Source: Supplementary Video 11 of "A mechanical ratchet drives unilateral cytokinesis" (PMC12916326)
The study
The authors ask how the very large, yolk-anchored cells of the early zebrafish embryo divide with a contractile actin band that covers only part of the cell and has loose ends. They combine laser cutting of the band with measurements of cytoplasm mechanics in interphase and M-phase.

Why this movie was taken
It shows examples of small laser cuts (about 2 µm long, 800 nm pulsed laser) placed inside the band, so that the material around the cut is band in both phases. Such cuts are used to probe the band's contractility. Transgenic embryos, no drug treatment mentioned; actin in grey (utrophin reporter elsewhere in the paper, not specified here). After a title card, four panels: left column interphase, right column M-phase, two examples each. Spinning-disc confocal, single z-slices, 60× objective; analysed cuts were filmed every 0.3 s. Each panel has a clock in seconds, starting at 0.0 s. Scale bars 5 µm.

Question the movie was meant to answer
What happens to the actin band around a small internal cut, and is the response the same or different in interphase and M-phase?

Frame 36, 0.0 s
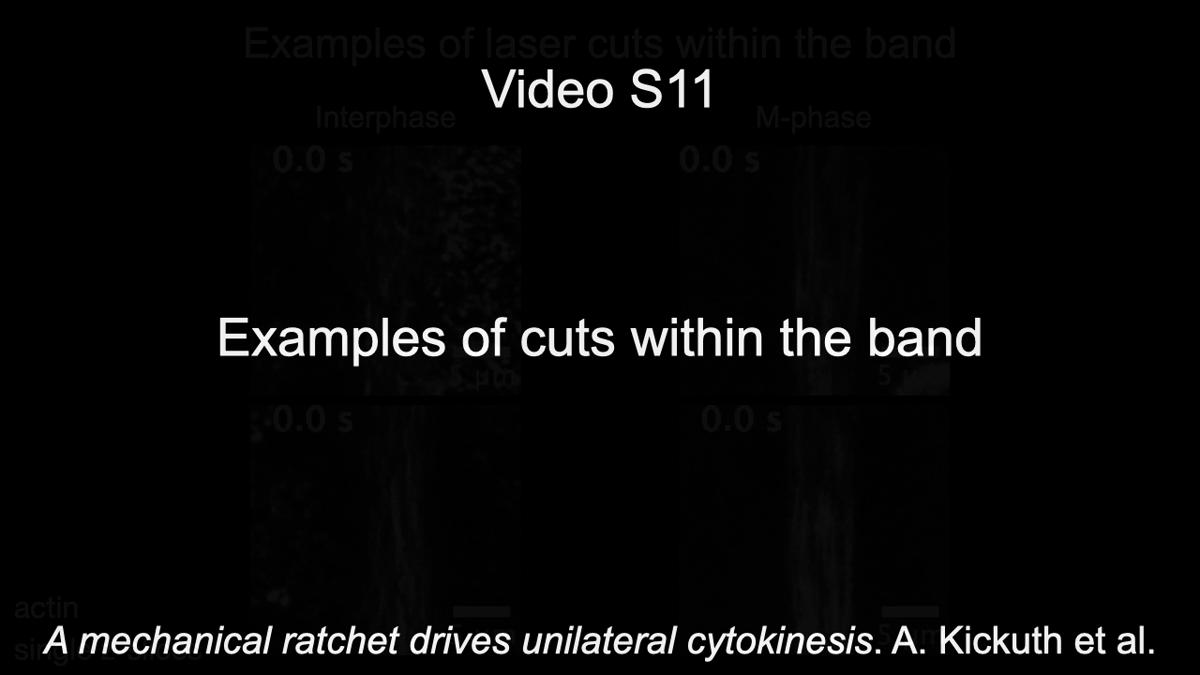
The early zebrafish blastodisc divides by assembling a contractile band of actin filaments, drawn together by myosin II, across a cell so large and so firmly joined to its yolk that the band cannot close into a ring. It spans only part of the cell, has two loose ends, and must therefore get its mechanical footing from elsewhere, such as the surrounding cortex and cytoplasm. Work on other contractile networks shows that cutting a band under tension makes its new edges spring apart, with an initial speed that reflects tension divided by local drag, so recoil is not a pure readout of force. Here the roughly 2 µm cut lies inside the band, leaving band material around it in both phases. If contractility were similar in interphase and M-phase, the openings should look similar, provided local drag is too; a difference could come from either tension or resistance.

No response can be judged yet, because the title card still covers the panels as they fade in at 0.0 s. Faintly behind it, actin already forms bundles running lengthwise in all four bands, the aligned arrangement expected of a structure that pulls along its length. Punctate actin flanks the first interphase band, probably belonging to the neighbouring cortex or cytoplasm.

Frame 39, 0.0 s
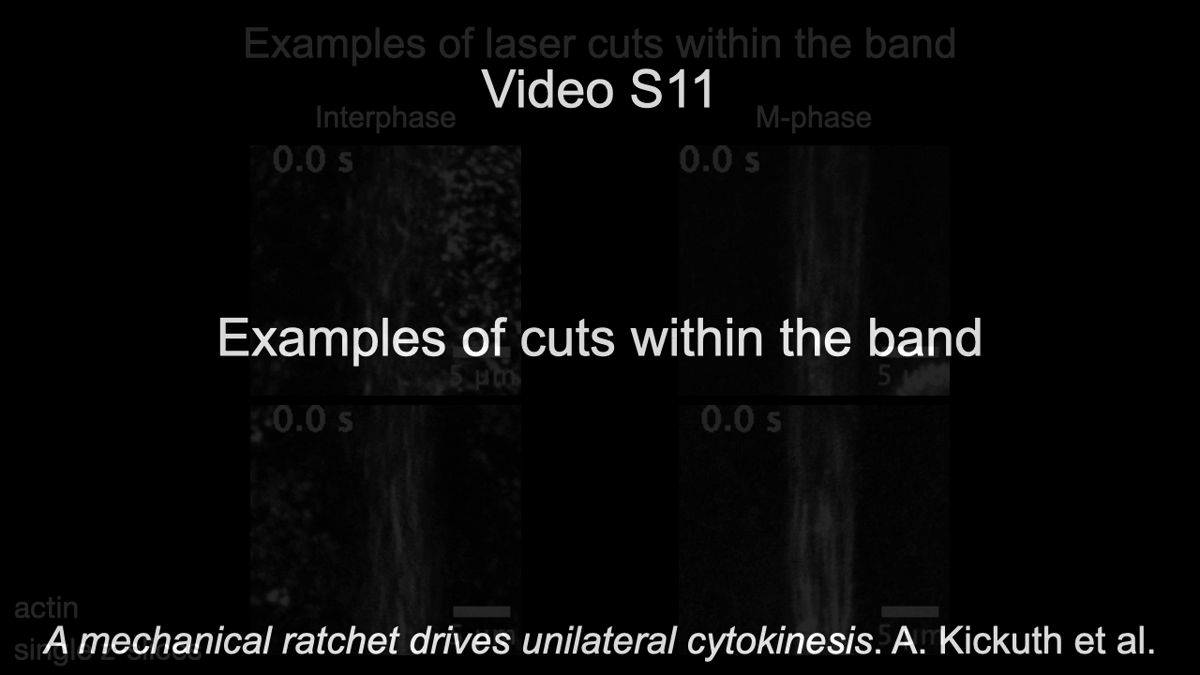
The bands have not responded yet: all four clocks still read 0.0 s, and the rising actin signal is only the movie fading in, not filament assembly.

The clearer view does show the starting state. Actin bundles run lengthwise through every band. In both M-phase examples they look fairly straight and sharply bounded against a nearly featureless surround. In the interphase examples, especially the first, the bundles look looser and wavier, and punctate actin lies beside the band. The earlier note mentioned these puncta only for the first interphase band, but they also flank the second.

The puncta may be small cortical protrusions or actin clusters that change with the cell cycle, though a slightly different focal plane could also reveal or hide them. Straighter bundles do not by themselves mean higher tension, since band age and local geometry also shape them. Only the opening after the cut can test that.

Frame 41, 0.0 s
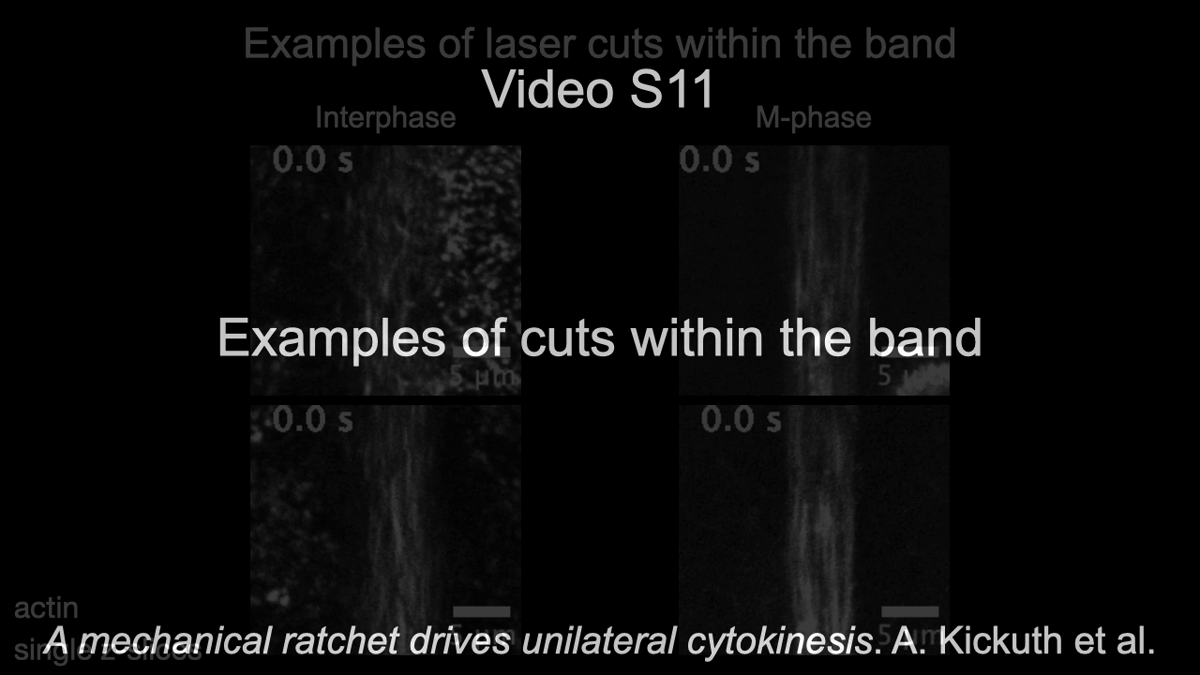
None of the four bands has moved: every clock still reads 0.0 s, and the actin bundles keep the same course and spacing, so the growing signal is still the fade-in and says nothing about tension or drag.

The clearer view adds two details to the starting state. Actin is uneven along the second M-phase band, with a dim stretch next to a brighter, more densely bundled one. This could be natural variation in filament packing, a tilt of the band out of the single optical plane, or an early trace of the cut; only a gap that widens from there would favour the cut. The first M-phase surround is also not entirely featureless, as I described it earlier, because a compact actin-rich patch lies beside the band at the edge of the field. It may be a cluster of cortical protrusions, so surface actin texture alone does not cleanly separate the two phases.

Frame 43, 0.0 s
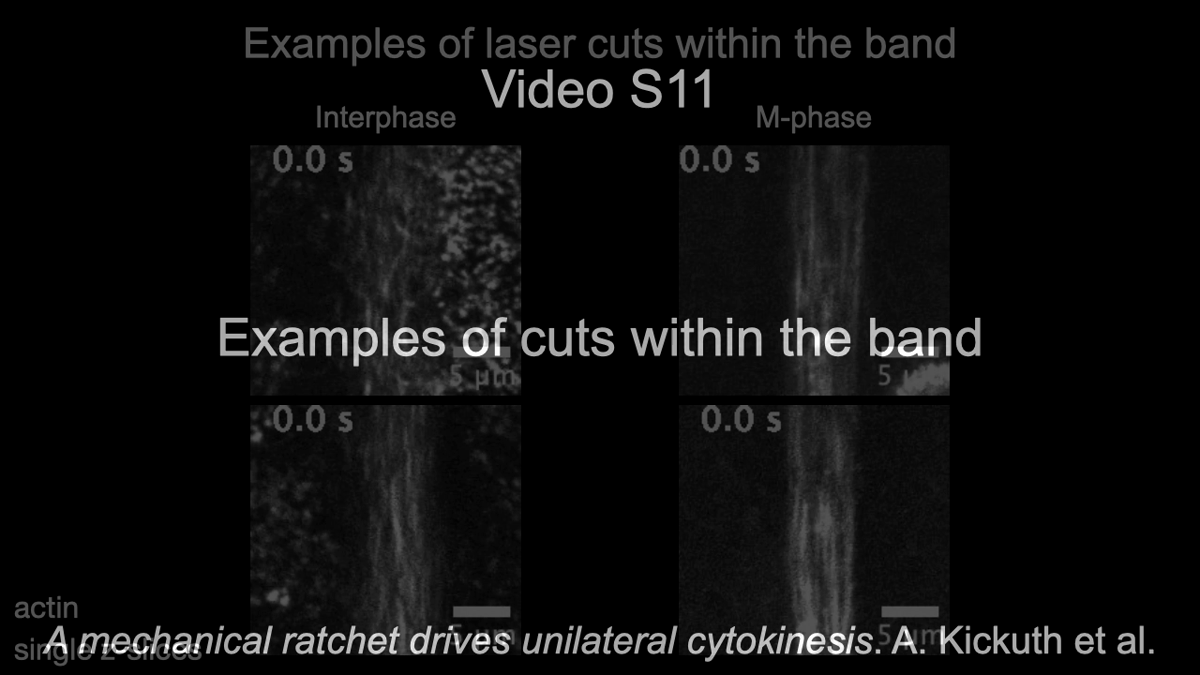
The actin bands are unchanged: every clock still reads 0.0 s and the bundles hold the same positions in both phases, so the stronger actin signal is still the fade-in. The dim stretch in the second M-phase band has not widened, but this is no evidence against a cut there, because no experimental time has passed for the band to recoil.

The clearer view does show that this band keeps roughly its full width across the dim stretch, with faint actin continuing along both margins while the brighter inner bundles begin beside it. If the stretch were a cut, the intact margins could still carry load past it and limit how far it opens. Uneven filament packing or a tilt out of the optical plane would look much the same, so its origin remains open.

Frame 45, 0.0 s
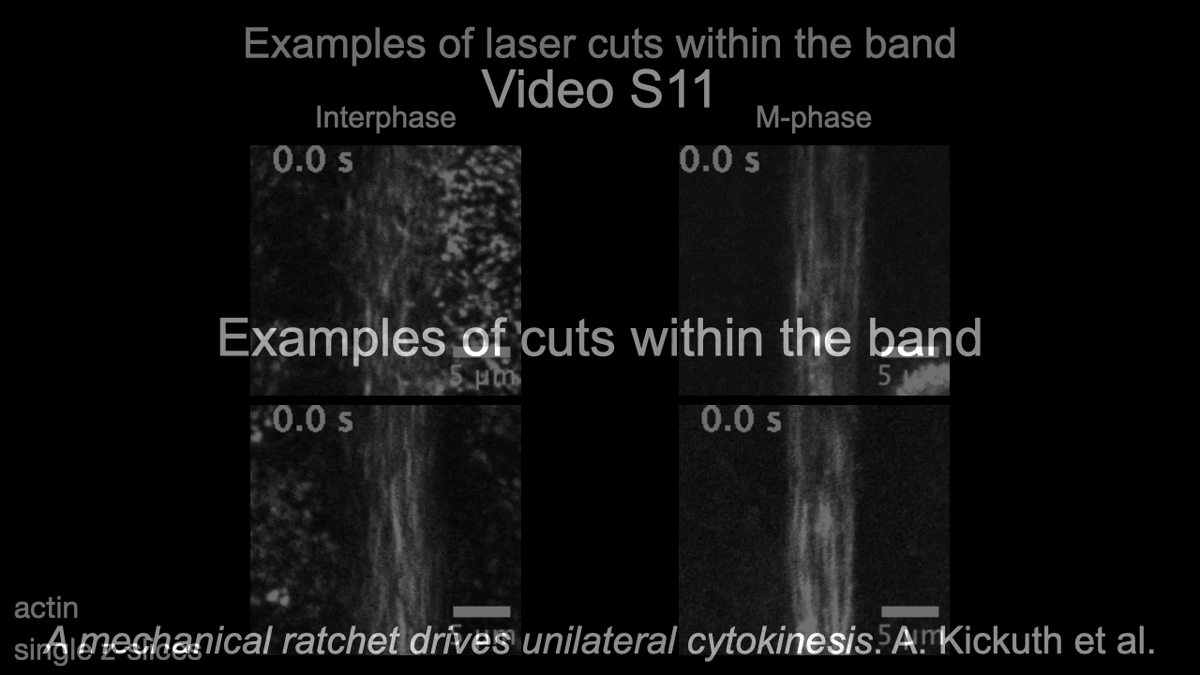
The four actin bands are still in their starting state. Every clock reads 0.0 s and no bundle has shifted, parted or straightened, so the brightening is again only the fade-in and cannot speak to contractility in either phase. The dim stretch in the second M-phase band also keeps the same extent, and its origin remains open.

The clearer view sharpens one point about the first interphase band, where a bundle near the middle is visibly bent while its neighbours run more nearly lengthwise. A bent filament bundle is probably not pulled taut along its whole length, so load within this band may be shared unevenly, or crosslinks may be drawing the bundle sideways. That would not make the band as a whole slack, because straighter neighbours could carry the tension, and a small cut's opening would then depend partly on which bundles it severs.

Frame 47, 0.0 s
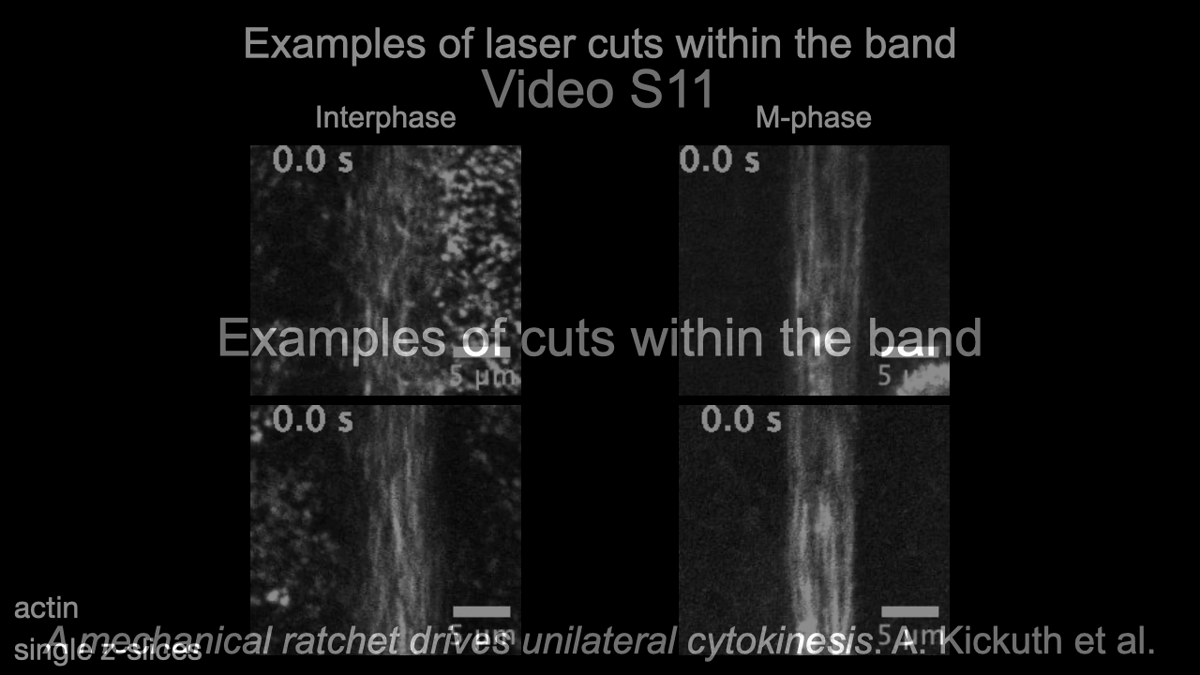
The four actin bands have still not responded. Every clock reads 0.0 s, each bundle keeps its course, and the dim stretch in the second M-phase band has not widened, so the slightly stronger signal is only the last of the fade-in. Tension and drag remain untested in both phases.

The starting state does add a caution about the interphase surround. Actin puncta are much denser on one flank of each interphase band than on the other, most clearly in the first example. A cell-cycle change in the cortex alone would probably affect both flanks similarly, so the imbalance suggests that the surface tilts through the single optical plane, or that the cortex differs locally on the two sides of the furrow. The puncta are therefore a weak guide to how firmly the surroundings would resist the band's recoil.

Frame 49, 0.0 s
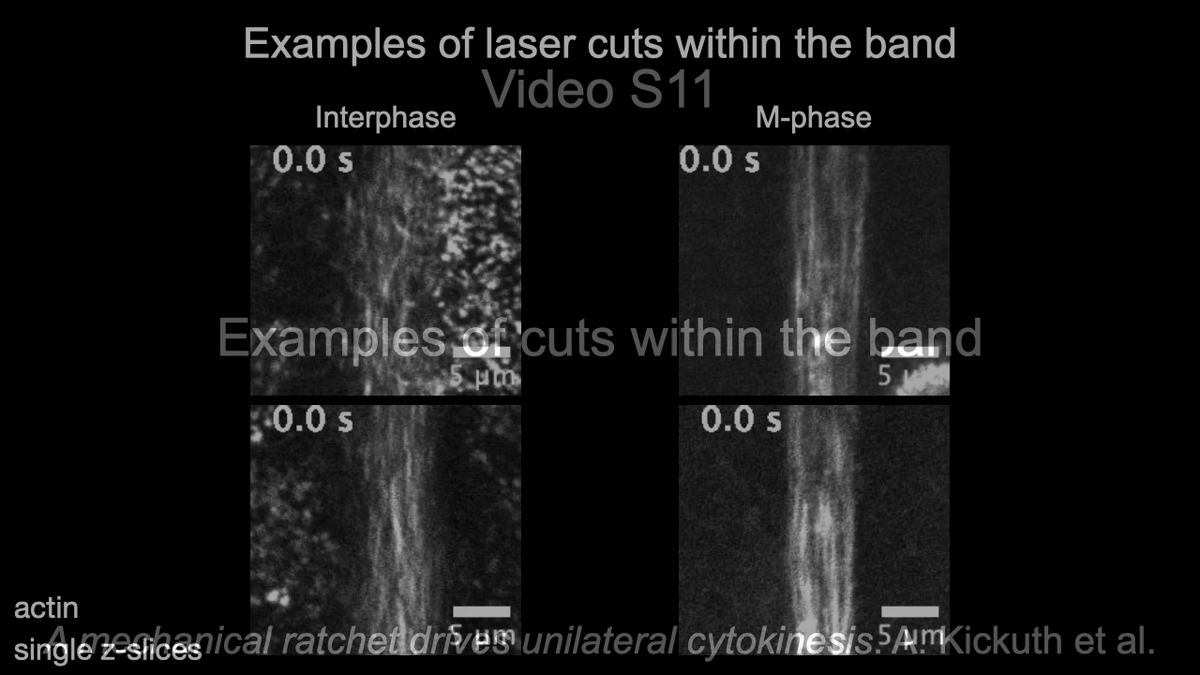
The actin bands remain in their starting state: every clock still reads 0.0 s, no bundle has parted or shifted in either phase, and the dim stretch in the second M-phase band keeps its extent. With no experimental time elapsed, the lack of opening is not evidence of low tension or high drag. I called the previous brightening the last of the fade-in, but the fade is still running, so actin brightness cannot yet be compared over time.

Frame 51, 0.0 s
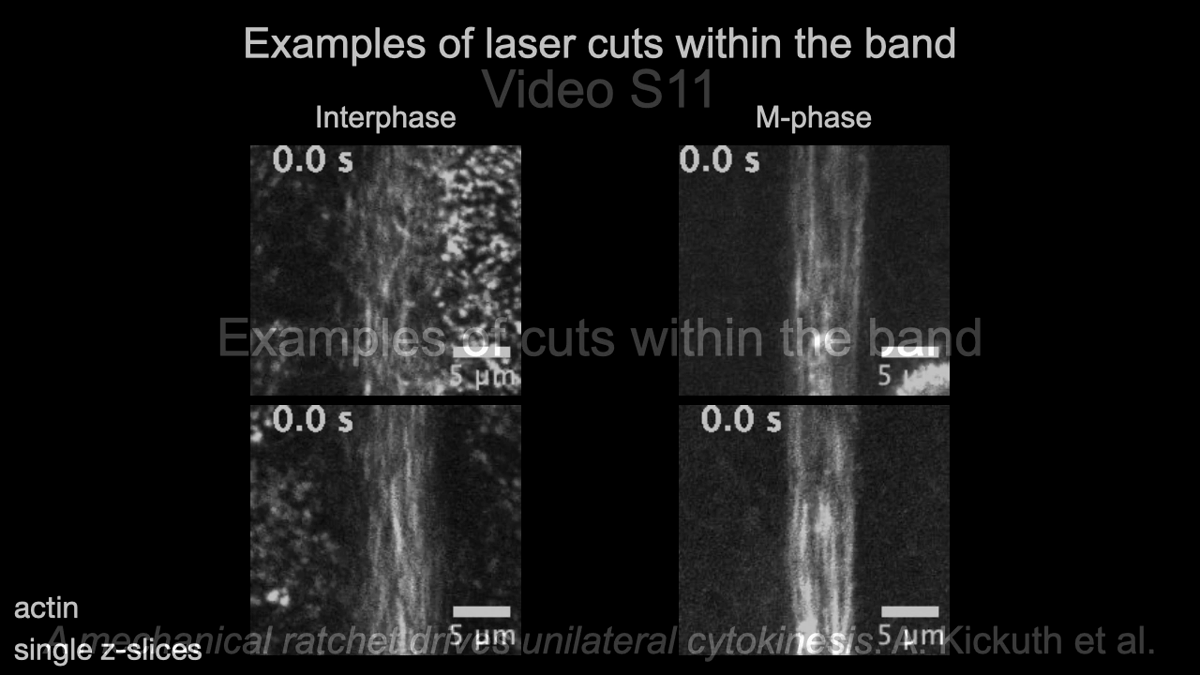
The actin bands have not changed: every clock still reads 0.0 s, and in both phases each bundle keeps its course, spacing and relative brightness while the title card thins over them. The dim stretch in the second M-phase band has not widened, and the bent bundle in the first interphase band has not straightened. Because no experimental time has passed, this stillness says nothing about how strongly the bands pull or how firmly their surroundings resist. The cut's effect can only be judged once the clocks advance.

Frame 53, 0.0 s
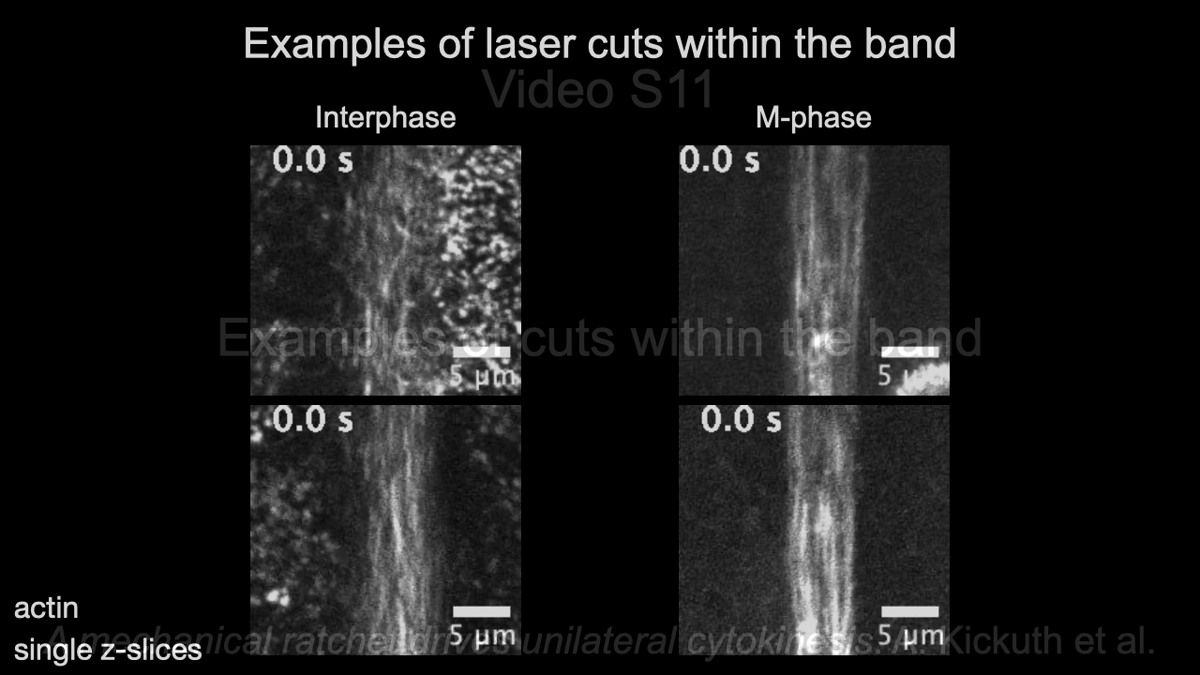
The four actin bands are still in their starting state. Every clock reads 0.0 s, no bundle has parted or shifted in either phase, and the dim stretch in the second M-phase band has not widened, so neither tension nor drag has been tested yet.

One feature of the first M-phase band needs care. A compact bright spot among its bundles could be read as a dense actin cluster, or as damage left by the laser, but it lies under the title lettering and weakens as the lettering thins. At least part of its brightness is therefore overlay. What remains may be a real local concentration of filaments, which could make the band stiffer there, but this can be judged only once the lettering has gone.

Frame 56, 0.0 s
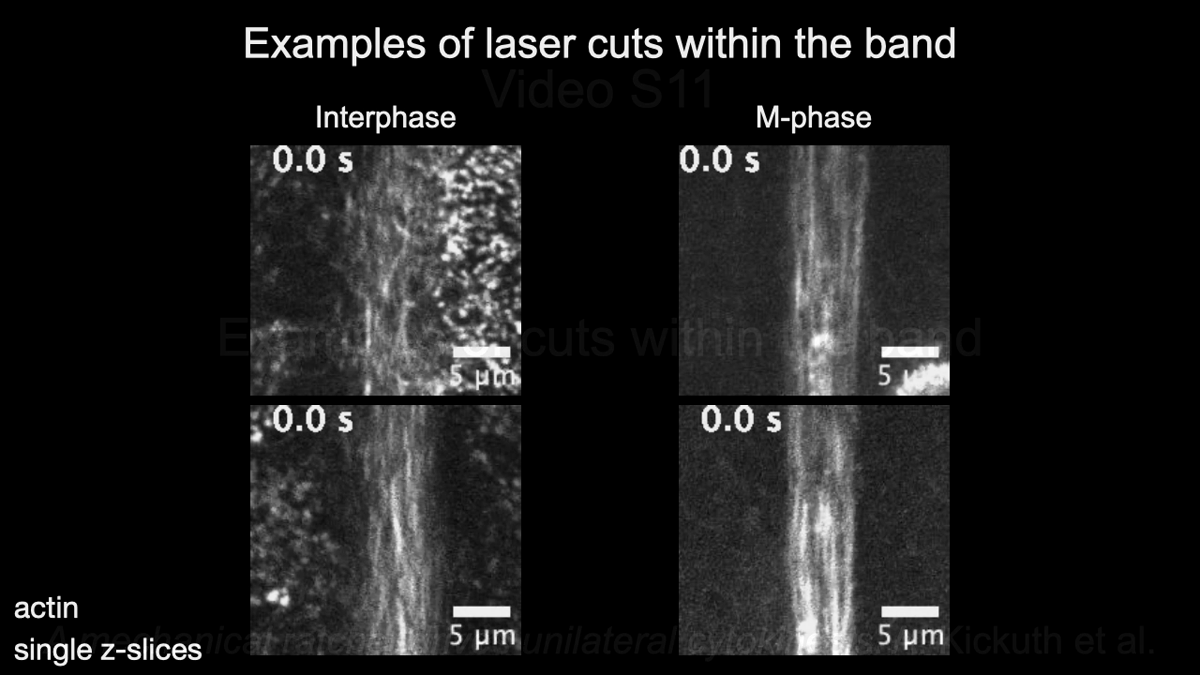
The four actin bands are still in their starting state. Every clock reads 0.0 s, and no bundle has parted, shifted or straightened in either phase, so the bands' tension and the drag on them remain untested.

The nearly vanished lettering does help with the bright spot in the first M-phase band. It persists among the lengthwise bundles while the overlay has faded almost completely, so most of what remains is probably real signal, and my earlier caution now applies only to its extra brightness. A local cluster of crosslinked filaments would fit, as would bundles crossing within the optical plane. Laser damage is less favoured but not excluded, because the frames do not show whether 0.0 s falls before or after the cut. If the spot is a filament cluster, it could serve as a landmark for following how nearby band material moves once the clocks advance.

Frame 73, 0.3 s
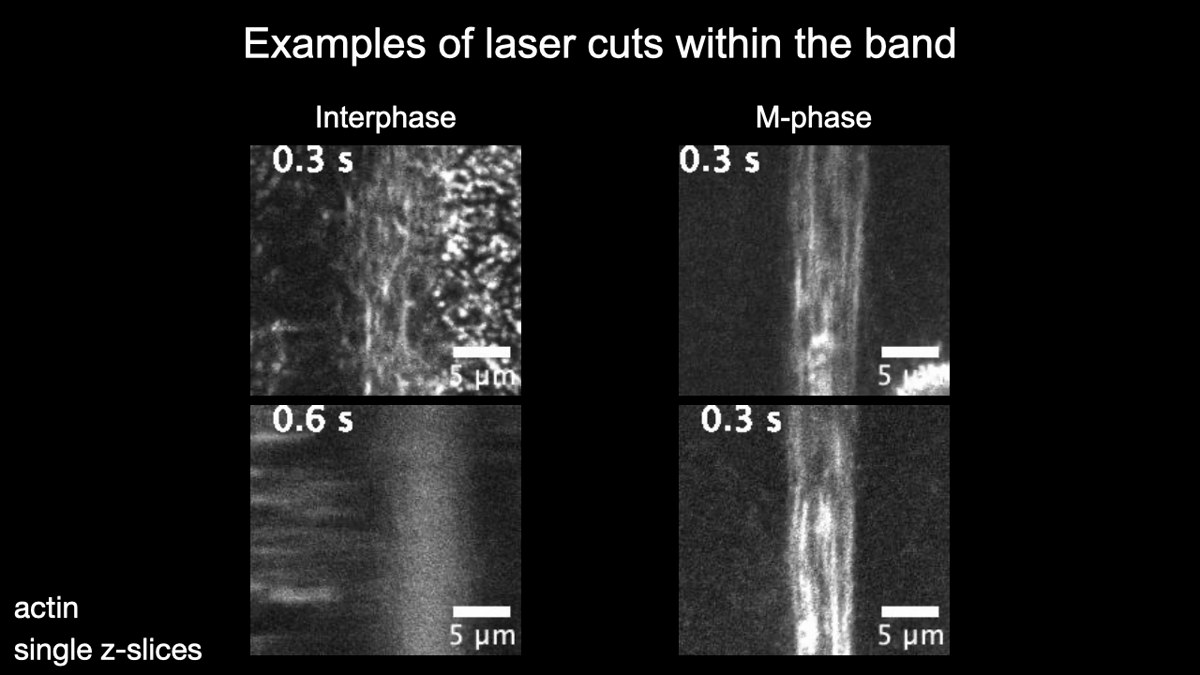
The bands enter their first measured moments still intact. By 0.3 s in both M-phase examples and the first interphase example, the actin bundles keep their course and spacing with no gap between them, so at this resolution the bands hold steady over one sampling interval.

In the second interphase example the bundles are unchanged at 0.3 s, but at 0.6 s band and neighbouring puncta alike are smeared in one direction, across the band. Actin filaments could not depolymerise or recoil this uniformly across the field within 0.3 s, so this is a shift of the image during exposure, probably as the cutting laser is engaged, and not the band dissolving.

If so, 0.0 s precedes the cut, at least in this example. That makes the dim stretch and the bright spot in the M-phase bands more likely pre-existing differences in actin packing or focus than laser damage. Recoil remains to be seen.

